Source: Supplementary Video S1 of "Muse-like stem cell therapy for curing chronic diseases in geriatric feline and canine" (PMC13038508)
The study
The authors treat umbilical cord mesenchymal stem cells (MSCs) from cats and dogs with five small molecules, aiming to enrich SSEA3-positive "Muse-like" cells, then test the cells in differentiation assays and in animal patients.

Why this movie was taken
It belongs to the mesodermal differentiation test. Feline MSCs treated with the five compounds (valproic acid, CHIR99021, PD0325901, Trolox, nicotinamide) were put through a cardiomyocyte induction protocol: 3 days in suspension with 5'-azacytidine, then plating on laminin and several weeks of growth factors. The cells are not genetically modified. The view is a single panel that looks like phase contrast; no fluorescent marker is visible in the frames supplied. The supplement calls it time-lapse, but the frame interval, total duration and day of culture are not given. Scale bar 200 µm.

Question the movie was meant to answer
How do the cells and cell aggregates in this culture look and behave over time after cardiac induction?

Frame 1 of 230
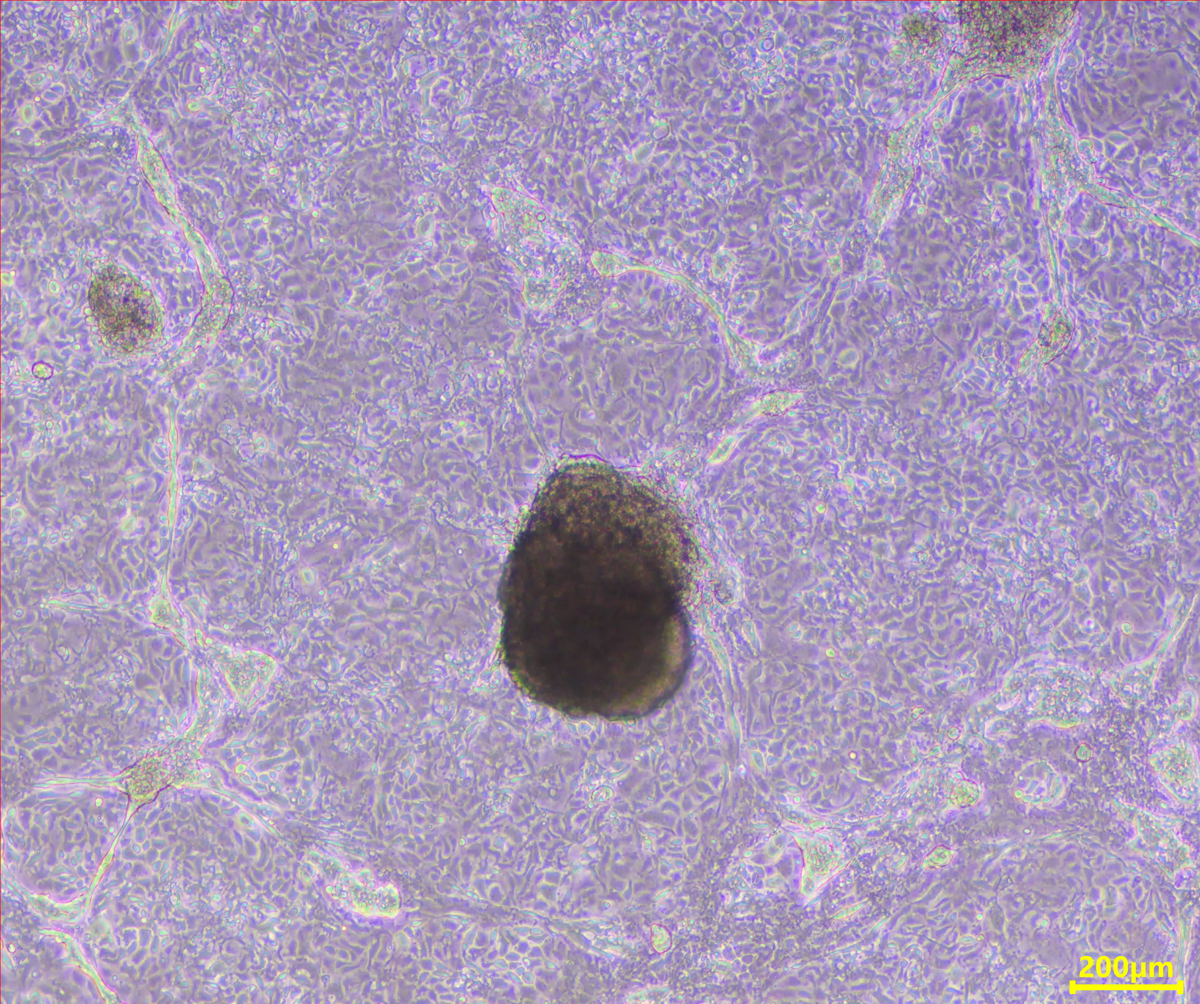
This culture comes from umbilical cord mesenchymal stem cells pushed toward a heart-muscle fate. In the protocol, 5'-azacytidine blocks DNA methyltransferases, loosening the silencing of some genes while the cells aggregate in suspension; laminin then gives their integrins a surface to grip, and growth factors act for weeks. If cardiomyocytes form, calcium transients should drive their sarcomeres to shorten rhythmically, and gap junctions should let neighbours beat together. Non-muscle stromal cells can also pull on each other, but by slow actomyosin traction. Movement, its rhythm and its speed are therefore what the movie can test, although the unknown frame interval limits any rate.

For now the cells have built a confluent sheet of closely packed, mostly polygonal cells. Thicker cords cross it and several converge on cell clumps, probably where cells have pulled together under tension. The main aggregate, roughly 350 by 470 µm, is many cells thick, so little light passes through its core. Its narrower end is looser and granular and merges with surrounding cells, suggesting anchorage there, while the opposite end is smooth and compact, with a paler lobe on one flank. Such a thick core may be short of oxygen, but nothing here shows it. One still frame cannot reveal contraction, and shape alone does not identify cardiomyocytes.

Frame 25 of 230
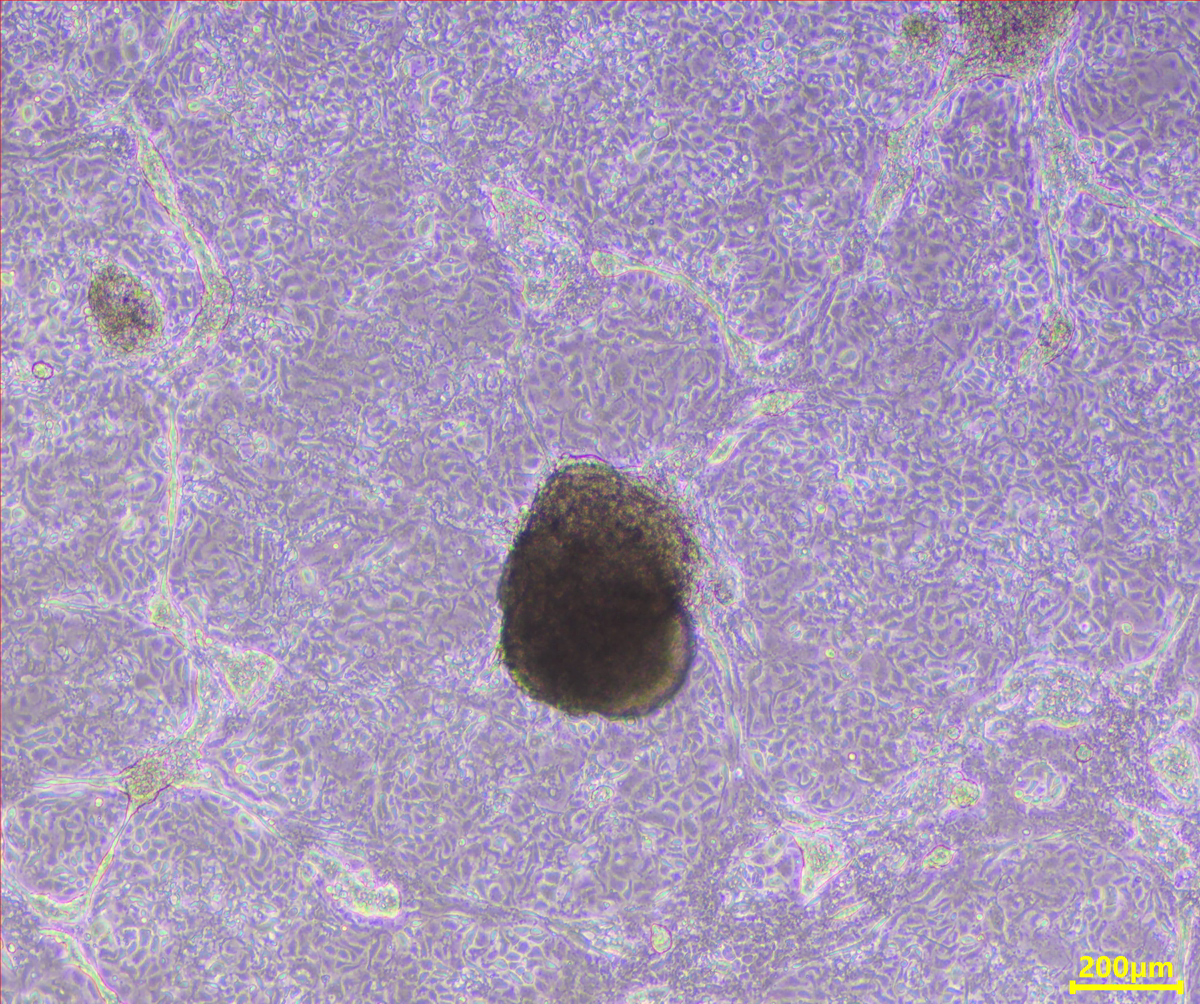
The main aggregate is settling outward, probably relaxing from a contraction that ended just before the movie began. The notch above its pale flank lobe eases outward by about 5 µm, the lobe follows by 2 to 5 µm and the smooth end draws back by about 3 µm, so the body widens slightly as it shortens. About two-thirds of the notch's movement comes in the first ten frames and the rest ever more slowly. A recovery that fades this way fits stretched matrix and cell contacts recoiling viscoelastically once force has fallen; slow actomyosin rearrangement is still possible, but would more likely proceed at a steady pace. The surrounding cells stay sharp, so focus is a weak explanation.

Around it, the sheet stays confluent and the cords keep their attachments. A low rounded mass at the margin of the field loses a faint texture change over the same first ten frames, a hint that more than one site was finishing a movement. No contraction starts in this interval, so whether these are working cardiomyocytes remains open.

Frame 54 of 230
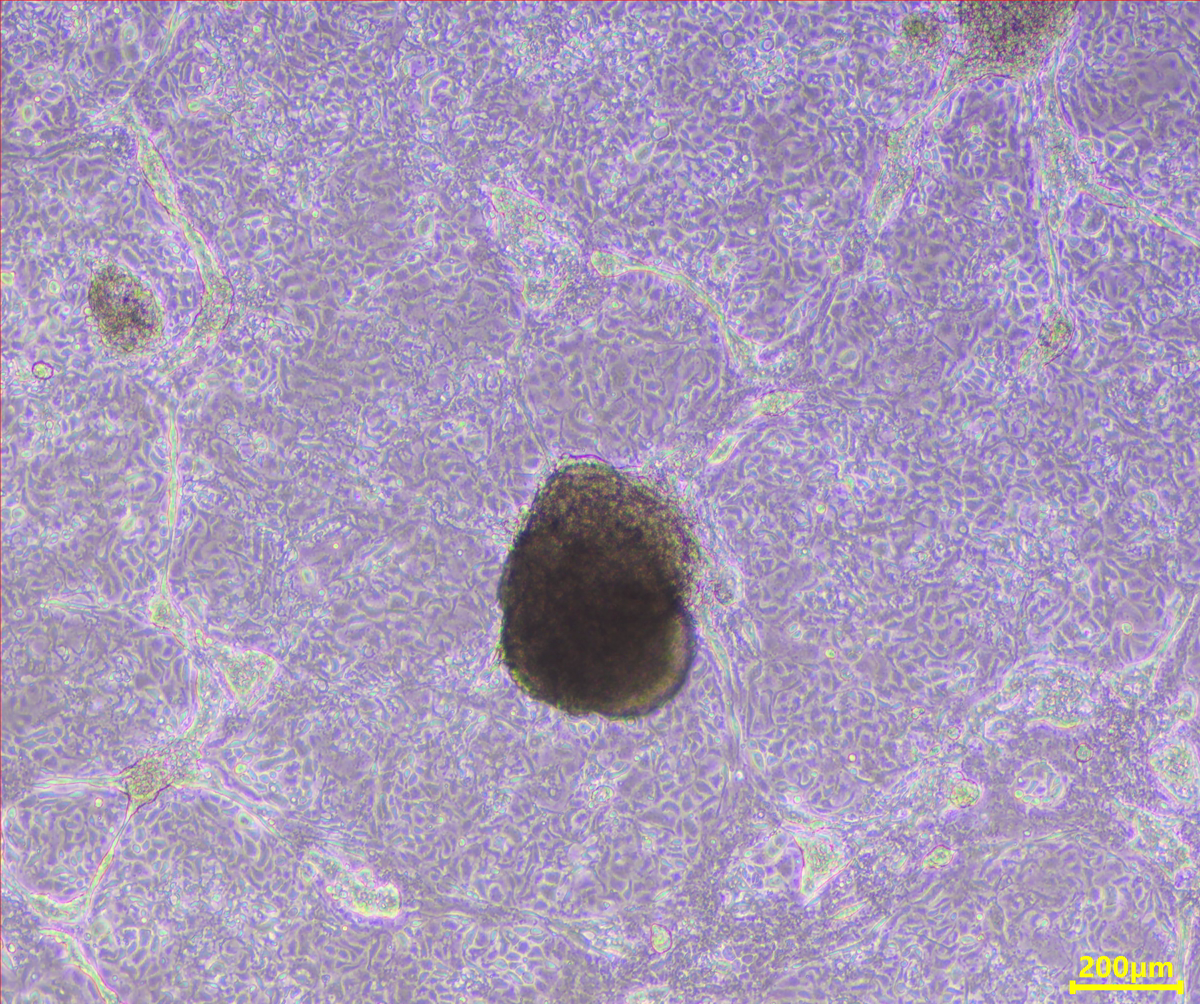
The culture is mechanically quiet over this interval, apart from the last of the recoil seen in the previous note. The notch beside the pale flank lobe eases outward by only about 2 µm more, far less than in the first 25 frames, while the rest of the main aggregate keeps its outline and anchorage. A movement that keeps its direction but fades fits tissue approaching its resting length after force has gone.

The sheet is still. Individual cells, the small clump and the cord curving through the sheet hold their places, and none visibly divides, migrates or rounds up. Either neighbour contacts and laminin adhesion hold the crowded cells almost immobile, or the stretch is too short for crawling to show, perhaps seconds to minutes. If it is that short, cardiomyocyte beating could still show up as brief, returning twitches. None appears here, but a pause between beats, or contraction too weak to deform the aggregate, would look the same.

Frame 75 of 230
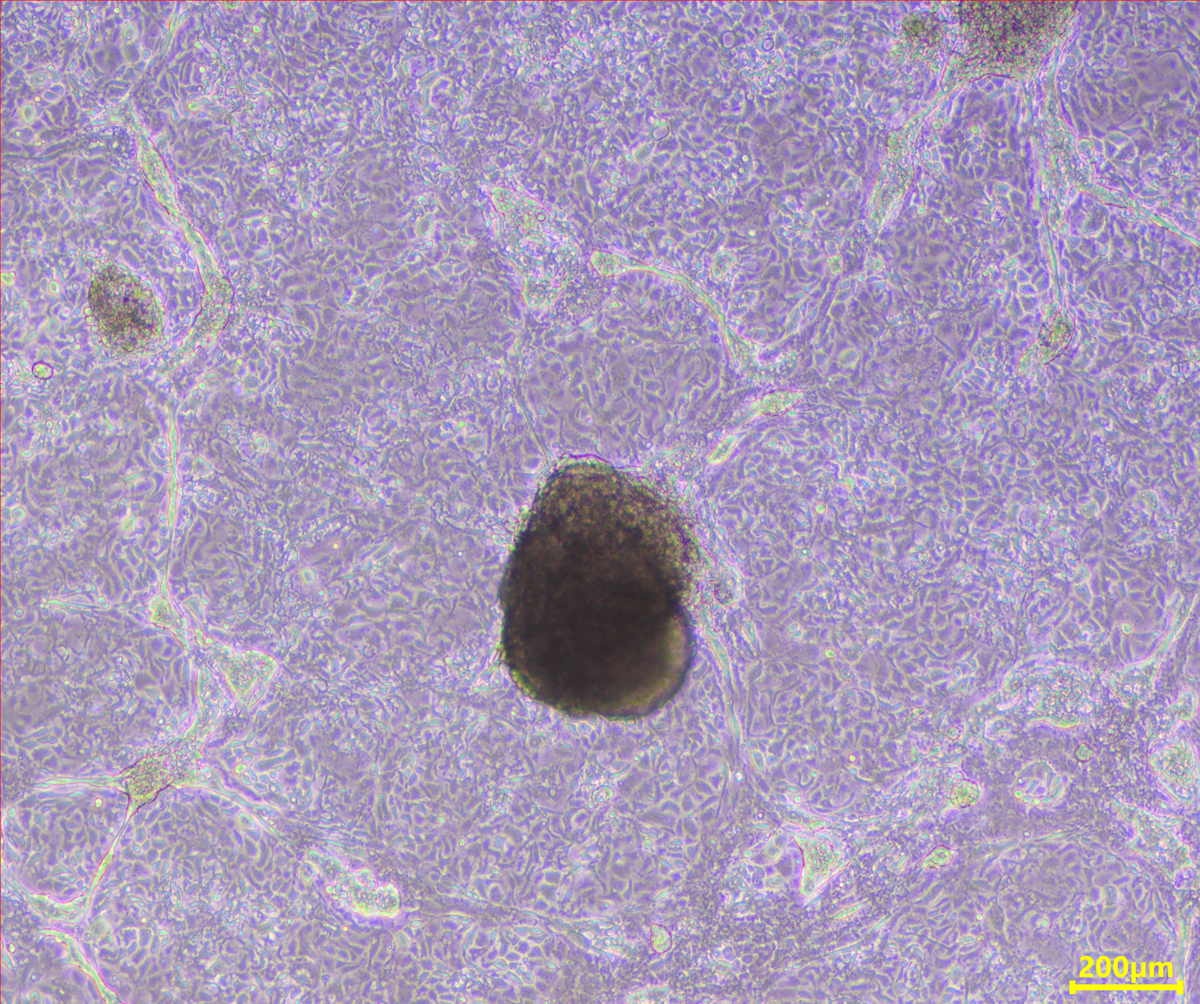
The main aggregate begins a contraction in the last step of this interval. It holds nearly still through frame 74, then shifts abruptly: the notch above its pale flank lobe draws inward by about 6 µm and the lobe by up to 3 µm, the upper part of the opposite flank moves in by about 2 µm, and the smooth end edges outward by about 3 µm. The mottling across the thick body and granular end rearranges at the same time. The surrounding cells and cords stay sharp and almost in place, which argues against a focus or stage shift and points to force generated inside the aggregate.

The sudden onset after a pause, with both flanks moving inward, fits many cells shortening together better than slow actomyosin remodelling; the outward settling before frame 25 would then be the end of an earlier contraction. If these are cardiomyocytes, a calcium transient spreading through gap junctions could trigger such shortening. One shift without a visible return, however, shows neither a beat nor cell identity. Relaxation followed by a repeat would strengthen the case for beating.

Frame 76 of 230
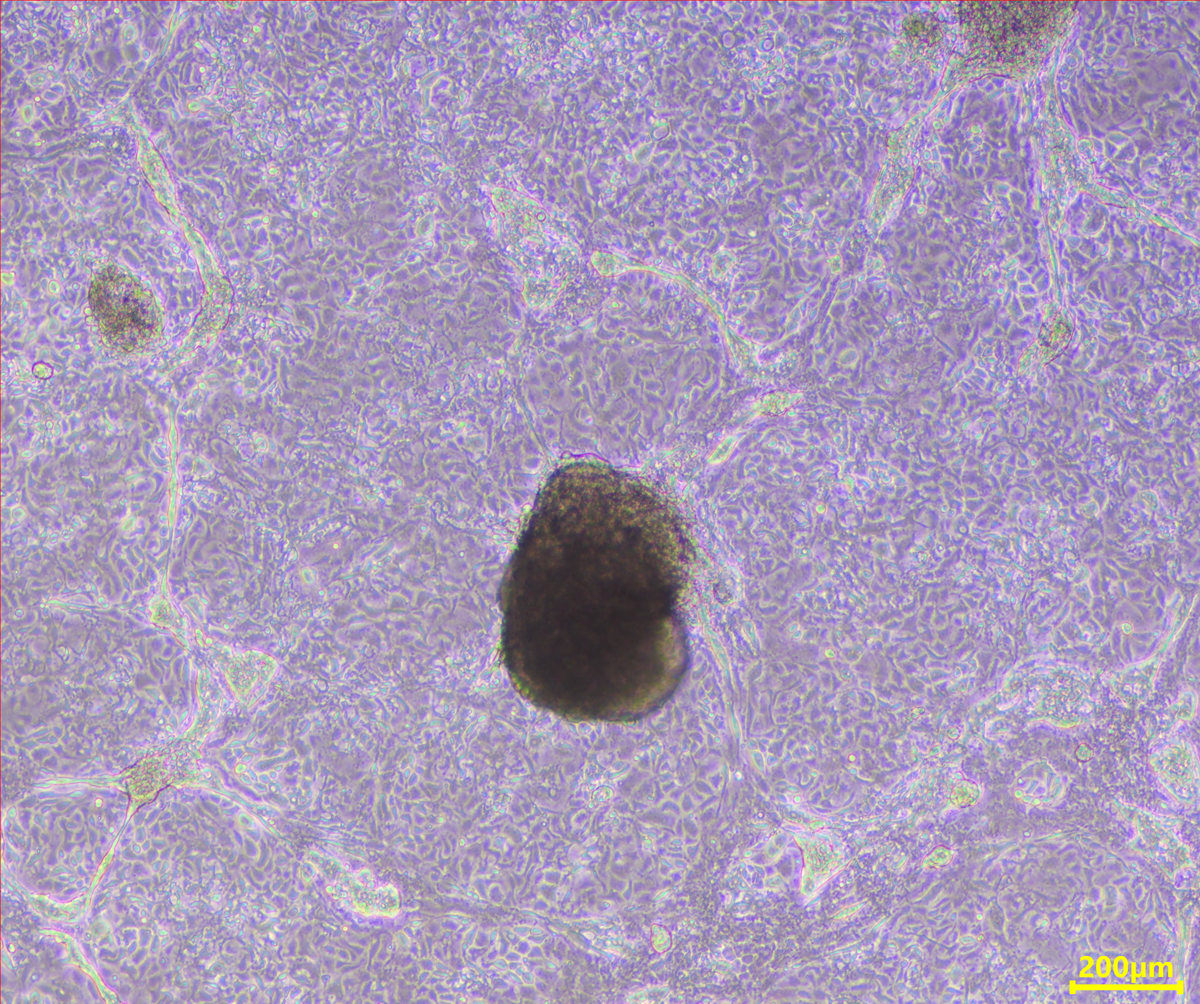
The main aggregate continues the contraction that began at frame 75, and far more forcefully: within one frame step it narrows and lengthens. The notch draws in by roughly 12 µm and the pale lobe by about 4 to 7 µm, the upper part of the opposite shoulder also pulls in, and the smooth end pushes outward by up to about 9 µm. Tissue is nearly incompressible, so shortening across the aggregate should squeeze it out along its length, as seen here. The mottling shifts through the granular end and much of the body, so many cells are being moved together.

Cells attached beside the notch are dragged 1 to 2 µm toward the aggregate, so the squeeze loads its surroundings. The cord ending near the granular end, and some cords and junctions farther off, also start to shift by a micrometre or less; the flat sheet between them does not. A passive slip now looks less likely, because it would carry the mass one way rather than bring both flanks inward. Sarcomere shortening triggered by a shared calcium rise is the probable cause, but neither is visible, the real speed is unknown, and a relaxation has yet to appear.

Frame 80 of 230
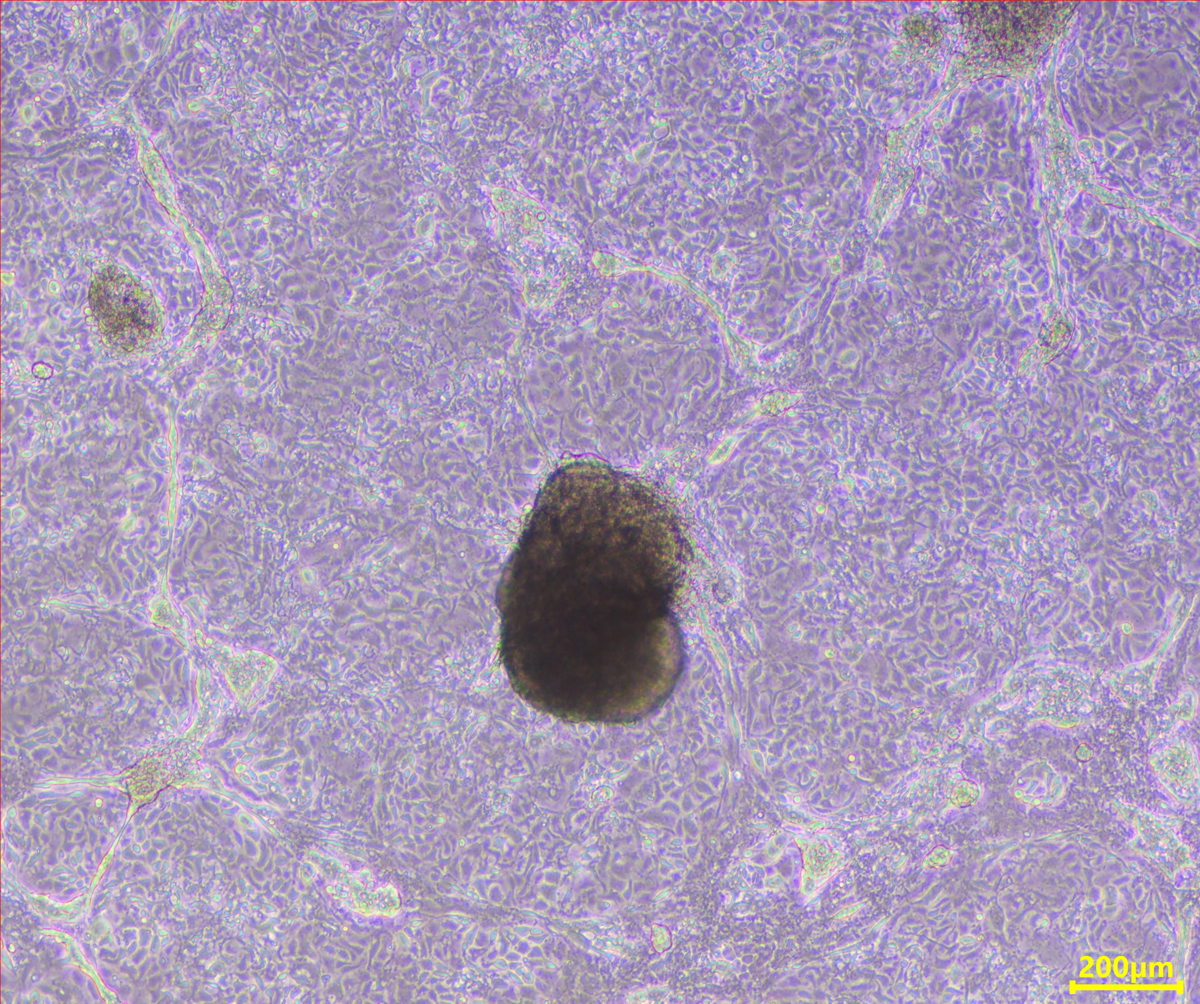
The contraction proves to be shared: while the main aggregate nears its peak, a second aggregate and much of the cord network also shorten. The second, granular aggregate, at the field's margin where several cords converge about 1.1 mm away, starts to draw in at frame 77, two frames after the main one, and by frame 80 has gathered inward by about 2 to 4 µm. Cords and junctions around the field shift by up to about 3 µm, beginning at frames 76 to 77. The flat sheet between them and the small compact clump do not measurably join.

The main aggregate is slowing: its notch draws in by about 9 µm more and its lobe by 6 to 9 µm, most of it by frame 78. The opposite shoulder bulges outward by a few micrometres, so cells near the notch are probably displacing softer or less active tissue. The lobe transmits more light as cells thin or leave the light path.

Sites this far apart, moving within a few frames with still cells between them, are unlikely to be simply dragged by the main aggregate. Excitation spreading along the cords, through gap junctions, is the probable link; cardiac fibroblasts can connect cardiomyocytes electrically, though conduction slows as more of them lie between [PMC3123623]. Relaxation has yet to be seen in the main aggregate.

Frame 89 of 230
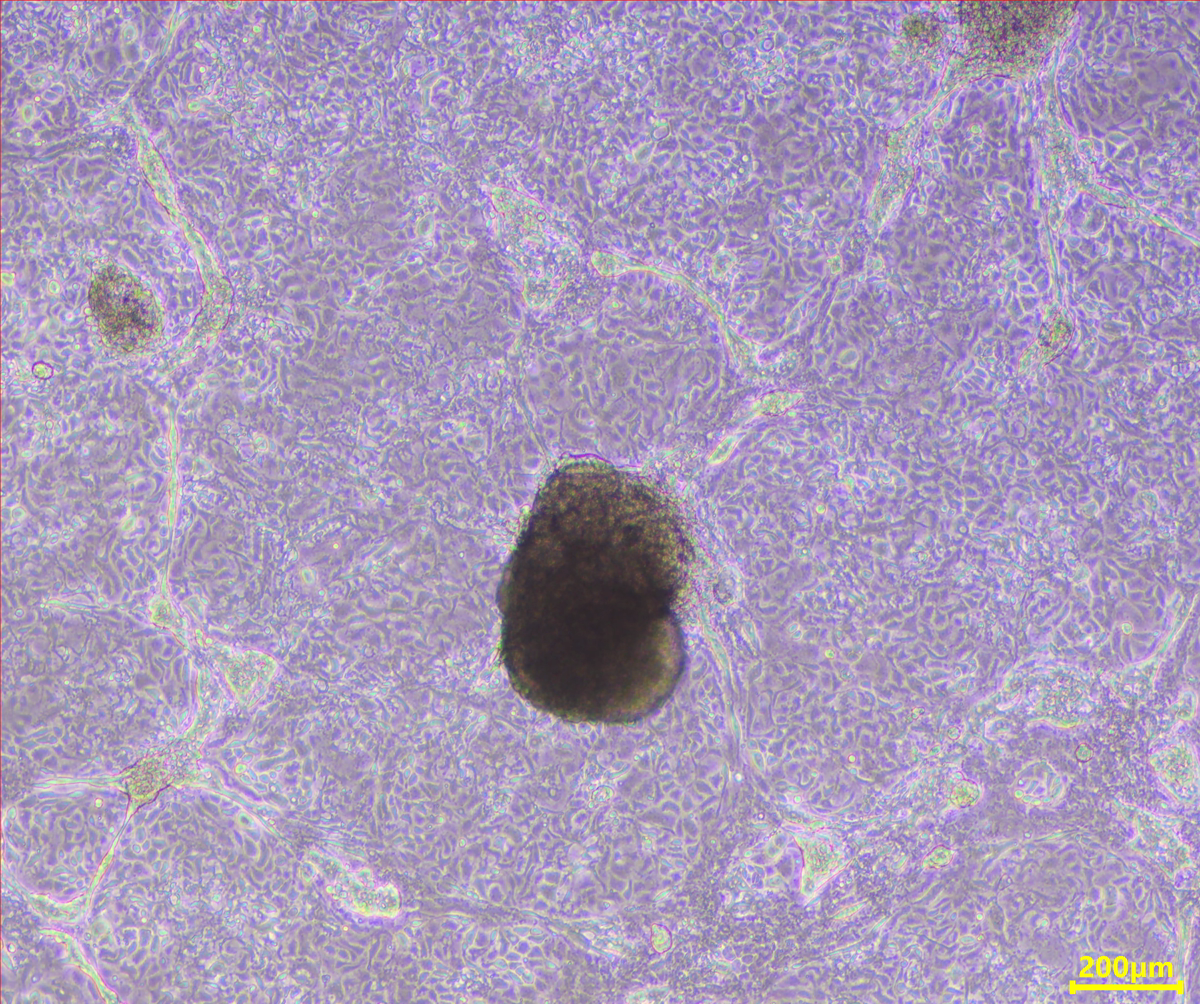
The main aggregate holds its shortened shape and then begins to let go, while the rest of the network has already relaxed. The second aggregate peaks at about frame 81 and is half released by 84, and most moving cords follow the same brief course; by frame 88 they are close to rest. The main aggregate stays near full shortening until about frame 86, then its notch eases outward by almost 3 µm and its lobe by 1 to 2 µm, with the lobe losing some of its translucency as cells slide back into the light path.

Because the cords and second aggregate release while the main aggregate is still contracted, they are not merely being pulled by it; they seem to contain their own contractile cells. Two durations under one apparent trigger suggest that the tissues differ, perhaps in calcium handling, action potential length or mechanical load; the main aggregate's bulk may slow its release. At the field's margin, a low rounded mass changes texture later, from about frame 80, and is still displaced.

If these are cardiomyocytes, raised calcium would keep myosin cross-bridges cycling through the plateau. Other coupled muscle could also hold this way, and the unknown frame interval prevents judging whether the hold suits a heartbeat.

